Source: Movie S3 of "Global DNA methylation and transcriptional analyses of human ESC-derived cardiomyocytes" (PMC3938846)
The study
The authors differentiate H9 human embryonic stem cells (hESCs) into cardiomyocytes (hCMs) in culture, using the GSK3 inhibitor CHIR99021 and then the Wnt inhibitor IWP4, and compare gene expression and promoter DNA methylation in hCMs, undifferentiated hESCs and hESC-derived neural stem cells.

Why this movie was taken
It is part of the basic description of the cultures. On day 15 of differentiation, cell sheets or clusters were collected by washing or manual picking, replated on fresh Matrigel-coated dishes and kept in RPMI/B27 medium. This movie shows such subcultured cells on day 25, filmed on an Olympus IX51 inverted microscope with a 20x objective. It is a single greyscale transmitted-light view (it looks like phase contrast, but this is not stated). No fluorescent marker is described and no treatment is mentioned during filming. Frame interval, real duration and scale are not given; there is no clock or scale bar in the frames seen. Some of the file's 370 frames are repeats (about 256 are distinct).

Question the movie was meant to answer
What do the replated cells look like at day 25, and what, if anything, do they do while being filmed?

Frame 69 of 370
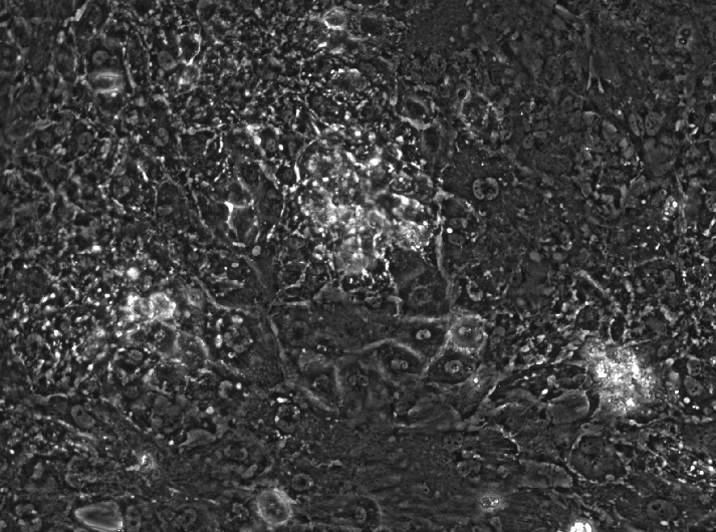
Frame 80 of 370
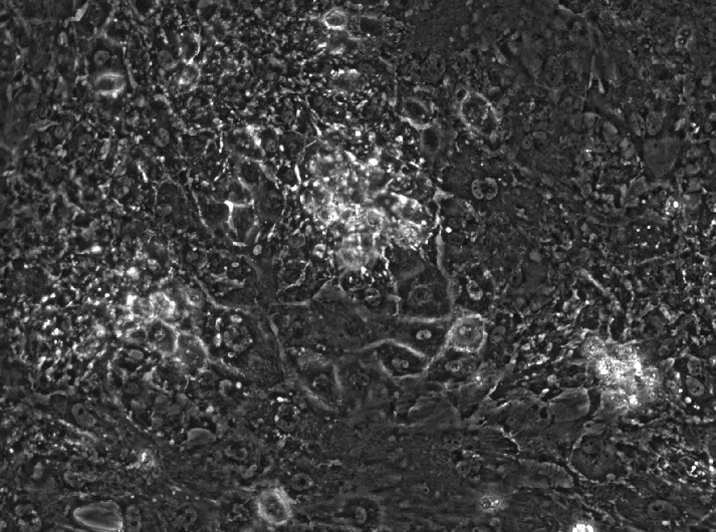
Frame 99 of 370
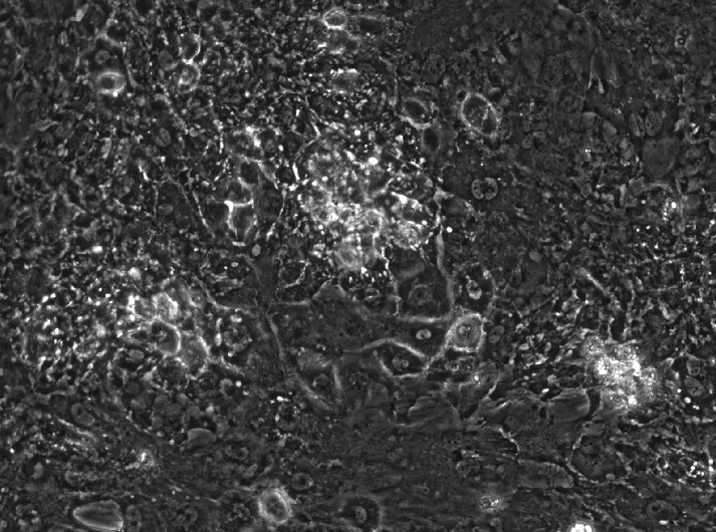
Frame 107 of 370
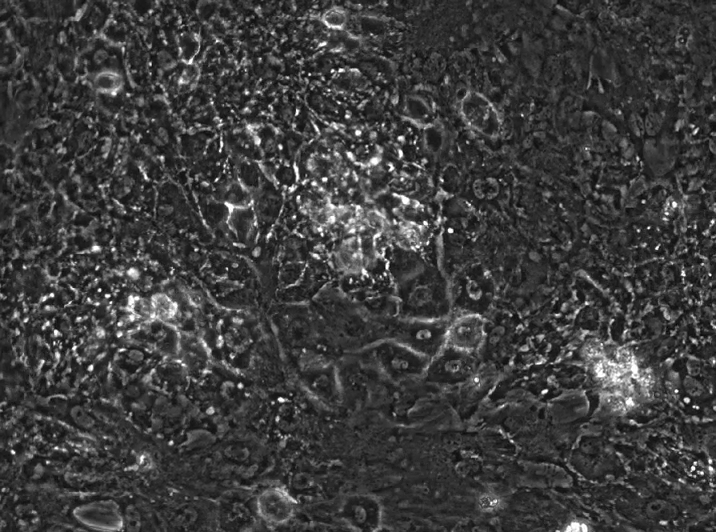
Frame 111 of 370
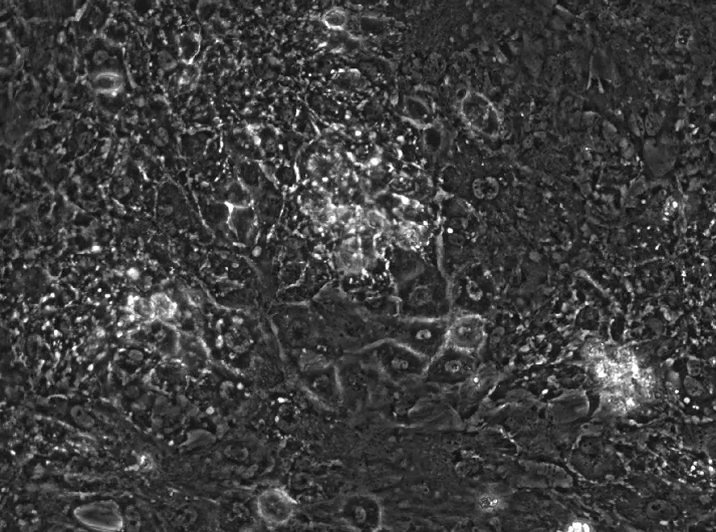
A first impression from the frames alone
Direction of pull reverses within each contraction, in all three beats. Seen: the pair is first pulled away from the central mound, passes its resting position during the contracted phase and ends displaced toward it, then returns late. This happens after starts near frames 70, 179 and 291. One contractile unit pulling on passive tissue would give a single excursion and return. Known from other work cited in the notes: multiphasic motion occurs in stem-cell-derived cardiomyocyte monolayers on rigid dishes and is attributed to uneven strength. Inference: two groups of cells compete, and the balance changes when one activates later, lasts longer or relaxes earlier. A single displacement trace from this spot would misstate beat amplitude and contraction time.

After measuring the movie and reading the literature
Beating heart cells pulled both ways each beat
In a dish of stem-cell-derived heart cells, one pair of cells is moved to one side and then past its resting place to the other side in all three filmed beats, while the tissue on its two sides shortens in turn, much as already reported for such cells on hard dishes.

What this movie cannot test comes first: there is no force, calcium or voltage signal, no time or pixel scale and no soft-gel or cutting experiment, so any cause is inferred from motion.

The motion itself is clear. In 3 of 3 beats (starting at frames 70, 179 and 291) the bright pair in the lower-left mound is drawn about 2 px left, passes through rest and ends 2 to 4 px right before returning. Thirteen or fourteen of 16 trackable small features in and around the pair do the same in each beat, with stable brightness and sharpness; two or three do not meet both thresholds. Drift is too small to explain it, and rest frames and a synthetic one-way pull give no reversal. The pair is not special: about a fifth of the field reverses by more than 1 px.

In Movie S2 reversal recurs in both fields measured, in 4 of 4 beats. It is a minority behaviour there: of 450 interior points, 38, 38, 22 and 21 move more than 0.5 px, and 16, 18, 7 and 7 of those reverse at the 0.3 px level; only 8, 6, 1 and 1 at 0.5 px. Two still points show none. Movie S1 is too coarse.

Beside the pair, left tissue shortens first while right tissue is stretched; then the roles swap. This holds in 12 of 12 row-beats over four rows, but on a fifth, lower row the early stretch does not reach the 1% threshold. Independent tracking agrees in 3 of 3 beats. In S2 the exchange appears in 8 of 10 point-beats at points chosen for reversing. Two neighbouring patches that take turns is the best reading, as the first reader proposed. The central mound, however, does not carry the pair back through rest: at that moment tissue between them is displaced toward the pair in 3 of 3 beats. That tissue does shift right at the pair's farthest point, so a late contribution from that side remains possible.

The source paper says only that the sheets contract. The behaviour is known: iPSC monolayers on rigid dishes show local, beat-constant multiphasic motion despite uniform voltage, attributed to uneven strength (PMC9299844). What is added is an example in replated ESC clusters with signed displacement and strain. A fixed order of shortening across the tissue is suggested but one position breaks it. That a single-spot trace would mislead follows from the reversal and is already implied by that paper.

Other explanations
1. One contractile unit plus elastic recoil: about 5%. Against: the second excursion lasts about 25-30 file frames and comes with 4-5% shortening on the other side. For: passive recoil of stretched tissue could supply part of that shortening; no force data.
2. Rim contrast, thickening or focus: about 2%. Against: granules reverse, brightness and sharpness stable. For: NCC falls in the right cell.
3. Drift or repeated frames: under 1%. Repeats do coarsen timing.
4. Sideways projection of out-of-plane tilt in a thick mound: about 5% as main cause; cannot be tested in one focal plane.
5. Other or mixed: about 3%.
Within the best explanation, delayed electrical activation or a slow calcium wave as the specific reason for the late patch: about 10%. Right-hand tissue is stretched first and shortens late, which fits delay and also weakness with simultaneous activation. Published monolayers show uniform voltage with multiphasic motion (PMC9299844).

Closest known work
PMC9299844 (opened by passages), nearest: human iPSC cardiomyocyte monolayers on plastic or glass. Same: single- and multi-peaked motion side by side, varying over about 100 um, constant from beat to beat; explained by uneven strength on a rigid surface, with a model in which strong cells shorten, neighbours are stretched, then forces shift. Left as new: an example in replated H9 ESC clusters, with signed displacement through rest and side-by-side strain; in the passages read they score number of peaks. They have voltage, calcium and soft substrates, which this movie lacks.
PMC7511828 (opened by passages): motion vectors in iPSC sheets; mechanical order did not follow electrical order, passive stretch suggested. No reversal through rest in the passages read.
PMC13574337 (opened by passages): tug-of-war between sarcomeres within single cells, largely random between beats. Here tissue patches repeat over three beats.

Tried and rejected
Drift, focus and rim-contrast artefacts: rejected. Central mound as the puller that carries the pair back through rest: rejected in 3 of 3 beats; its late contribution not excluded. My earlier wording that tissue at x225-260 moves toward the pair through frames 78-96 was too wide: x260 turns only at about frame 84. A smooth relay of shortening: weakened by x165. Wave speed: not computed, time and pixel scales unknown. Dense template matching ran out of memory, replaced by optical flow. S1: no usable signal. Largest S2 reversals at the image edge in a check not used; interior points and an interior lattice used instead.

